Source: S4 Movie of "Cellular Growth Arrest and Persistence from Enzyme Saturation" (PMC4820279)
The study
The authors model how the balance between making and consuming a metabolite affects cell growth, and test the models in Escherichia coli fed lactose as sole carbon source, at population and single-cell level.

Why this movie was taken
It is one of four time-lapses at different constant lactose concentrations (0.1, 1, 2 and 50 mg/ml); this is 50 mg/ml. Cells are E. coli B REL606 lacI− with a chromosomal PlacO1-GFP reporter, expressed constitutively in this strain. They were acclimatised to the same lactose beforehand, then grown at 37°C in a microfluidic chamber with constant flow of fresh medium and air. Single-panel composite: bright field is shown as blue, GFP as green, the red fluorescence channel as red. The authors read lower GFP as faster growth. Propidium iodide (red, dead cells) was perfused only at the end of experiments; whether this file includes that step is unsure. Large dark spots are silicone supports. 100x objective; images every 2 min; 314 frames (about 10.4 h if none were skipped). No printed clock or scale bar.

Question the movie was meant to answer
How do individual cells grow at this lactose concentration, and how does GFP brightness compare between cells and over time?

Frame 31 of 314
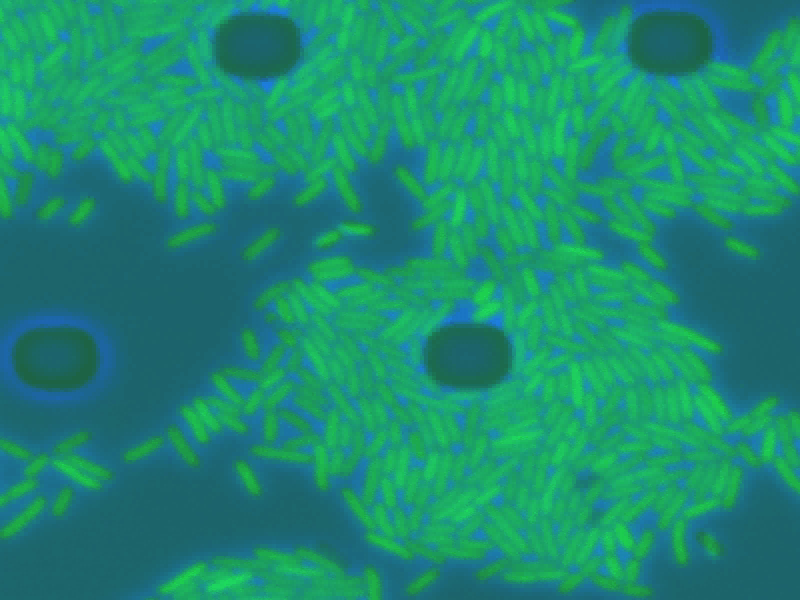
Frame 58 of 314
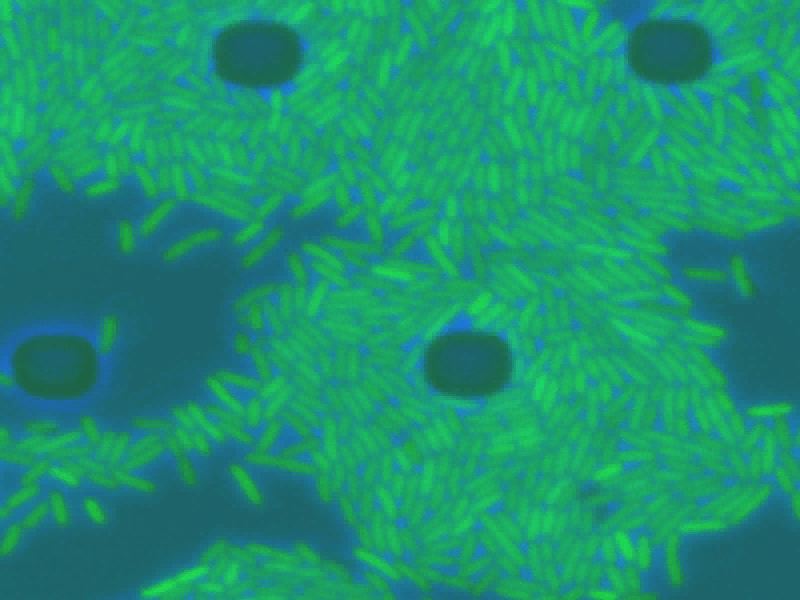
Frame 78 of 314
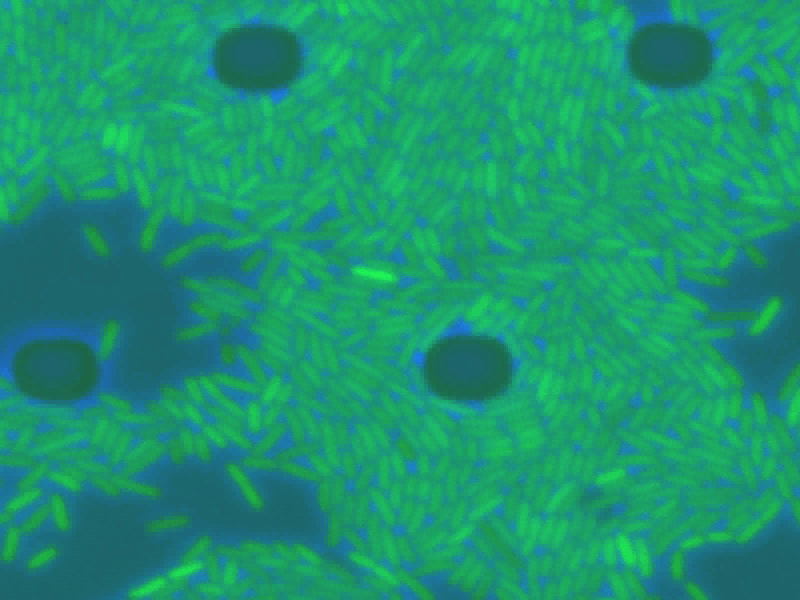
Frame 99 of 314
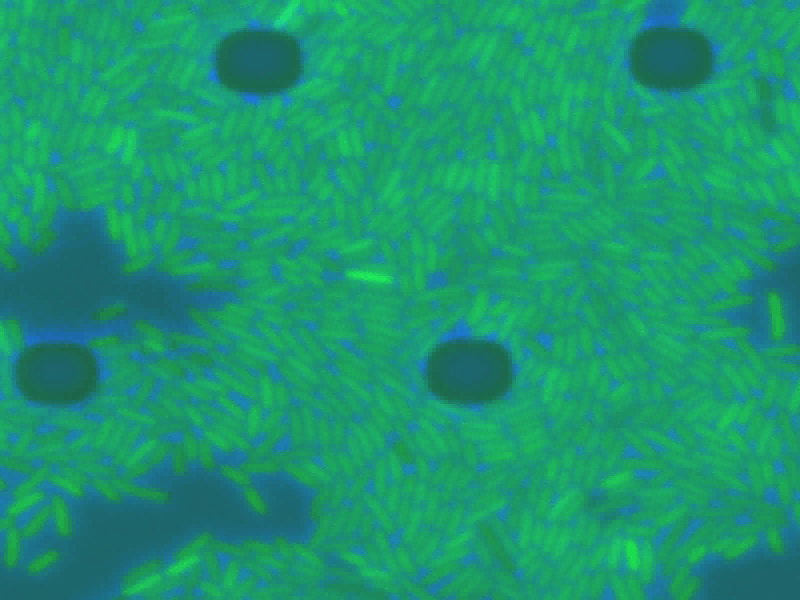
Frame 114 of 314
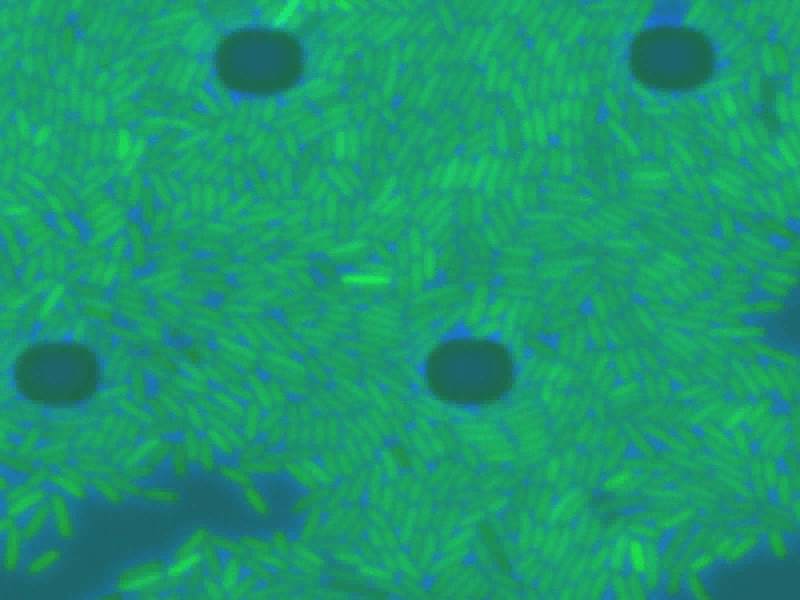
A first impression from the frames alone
A nearly non-elongating rod brightens for about two hours, then loses its GFP abruptly. Seen in frames: this rod becomes the brightest in view, stays undivided and lengthens little, then is an almost GFP-free rod-shaped remnant by frame 126; the notes place the loss within one two-minute step. Established knowledge: stable GFP accumulates when synthesis continues without dilution, and such fast single-cell loss fits leakage, not dilution. Inference: growth failed before expression, and expression before envelope integrity. That order would be expected if uptake or a metabolite overloads one cell, but osmotic or mechanical damage could give it too. Other failed rods were not unusually bright beforehand, so this may be only one route to failure.

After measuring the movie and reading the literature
One stalled bacterium brightens, plateaus, then suddenly bursts
In a colony fed very high lactose, one bacterium that barely lengthened brightened for up to about an hour, dimmed slightly for about 80 minutes, then lost over four-fifths of its excess green signal within two minutes; this order was seen in one cell only.

This rests on one cell. The tests that would settle its cause were not run: raw-intensity calibration, growth of its packed neighbours, an in-movie bleaching control, and any uptake or osmotic test.

What is seen: from frame 57, when cleanly resolved, the rod is about 38 px long, and it stays undivided to frame 122. Fitted elongation is 0.056 per h, against a median area growth of 0.21 per h in 12 isolated edge rods, some of them also nearly static. Its summed excess rises 73% by frames 77-81 with no gain in length, while width, edge sharpness and nearby background hold steady. The rise ends near frame 80; the signal then declines at about 0.15 per h for 84 min. So it does not brighten for two hours. Between frames 122 and 123, 82% of the excess is lost. A bright body is left at one pole, and the ghost region later takes up dye. Envelope failure is the only good reading of that step.

What counts against the proposed account: before frame 57 the cell is blurred, overlaps others and slips about 22 px. Bright field is darkest at the GFP peak, and a larger box stays bright after the rod dims, so optical effects remain possible. Length creeps up again after frame 80, though area is flat. The order "growth fails, then expression, then integrity" is thus compatible with this cell but its first step is the weakest; the end of net GFP gain long before rupture is the firmer part.

Stopped dilution with unchanged synthesis predicts a gain of about 14-25% in 41 min. I measured 73% on local subtraction and 32% on a conservative baseline. Raised synthesis is possible, not shown. A bright, non-elongating rod at 2 mg/ml dims at a similar rate without lysing, so bleaching could explain the decline.

Nothing ties the event to sugar overload. Of ten other candidate deaths inspected, three were abrupt and not bright beforehand, two were ambiguous and five showed no clear event. Two other bright rods persisted to at least frame 120. Brightness was not needed in those three losses; the fates are too few for a rate.

The source paper already links bright, arrested and dying cells at endpoint (Fig 3C) and in words. The nearest outside study I opened, on starvation, separates growth arrest from decay of production, but most cells survive. A colicin study shows brightening then lysis. What is left is one cell's timing: a new case of a known kind, worth checking on raw data from many cells.

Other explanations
1. Focus, overlap or z-shift drives the rise (about 35% for frames 57-80; about 60% as contributor before 57). For: blurred broad patch at 46-54, slip at 56-57, bright-field minimum at the GFP peak, box mean not specific. Against: stable width, edge slope and ring after 57.
2. Ordinary accumulation, unchanged synthesis, no dilution (about 35%). For: near-zero elongation; on the conservative baseline +32% against an expected 14-25%. Against: +73% on local subtraction.
3. Raised synthesis, such as a stress or lysis-gene programme (about 25%). For: fast rise, plateau, lysis. Against: constitutive reporter, no stress marker, scale uncertainty.
4. Shrinkage concentrating GFP (under 10%). Against: area flat while summed signal rises.
5. Post-80 decline is bleaching or decay without synthesis (about 70%). For: -0.15 per h is similar to one bright S3 rod, about -0.20 per h from 42.2k to 25.9k over 72 frames. Against: different acquisition and scale; slow leak not excluded.
6. Cell moved away (under 3%). Against: the ghost stays for hours. Single-frame dark/teal pairs in S3 at frames 40 and 80 look like motion between exposures (inference).
7. Brightness itself causes failure: not supported. Two other bright rods, matched by position, persist over frames 60-120 (near x 630, y 550 and x 185, y 570); their later fate was not followed.

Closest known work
PMC4820279 (source; opened: passages, Fig 3, S1 Text): same movie; reports bright = arrested and linked to death; lacks this cell's time course.
PMC13639054 (nearest outside paper; opened, passages): E. coli single cells after carbon loss, separating production, bleaching and degradation; continued or burst production after growth stops raises concentration, then production decays. Differs: starvation, at least 92% survive two days, synchronous arrest, high constitutive promoters nearly constant.
PMC4353708 (opened, passages): colicin E2 reporter; cells brighten and then lose fluorescence by programmed lysis. Differs: lysis operon, plasmid reporter.
PMC5007472 (opening of abstract only): live dye perfusion to time cell death; method.
PMC8289217 (opening of abstract only): explosive lysis and blebbing in phage-infected E. coli; resembles the polar body only.
Left as new: only the within-cell timing (gain, about 84 min without net gain, rupture) in one lactose-fed cell.

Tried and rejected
Unbounded capsule fit failed over frames 57-69, replaced in a check. Drop-based death detection gave 234 hits, mostly movement, though it ranked this rod first; not used as a count. Ghost tracker: no output, then 41 tracks including gaps and background; ten candidates were inspected by eye. Of those ten, 3 are clear abrupt losses without prior brightening (about 160-162, 188-190, 228-230). Two are ambiguous and could count against "others were not bright": a modestly bright rod near (514,559) disappears at 65-66, and one near (744,412) is brighter at 126-136, ordinary by 140 and dark by 156. Five show no clear event. Box-light conservation was dropped as proof (see best explanation). Dark-spot counts in S1-S3 are unvalidated. The S3 track seeded at (333,427) swapped cells and was dropped; the one seeded at (370,180) is valid only from about frame 19. Searches found no matching trace.

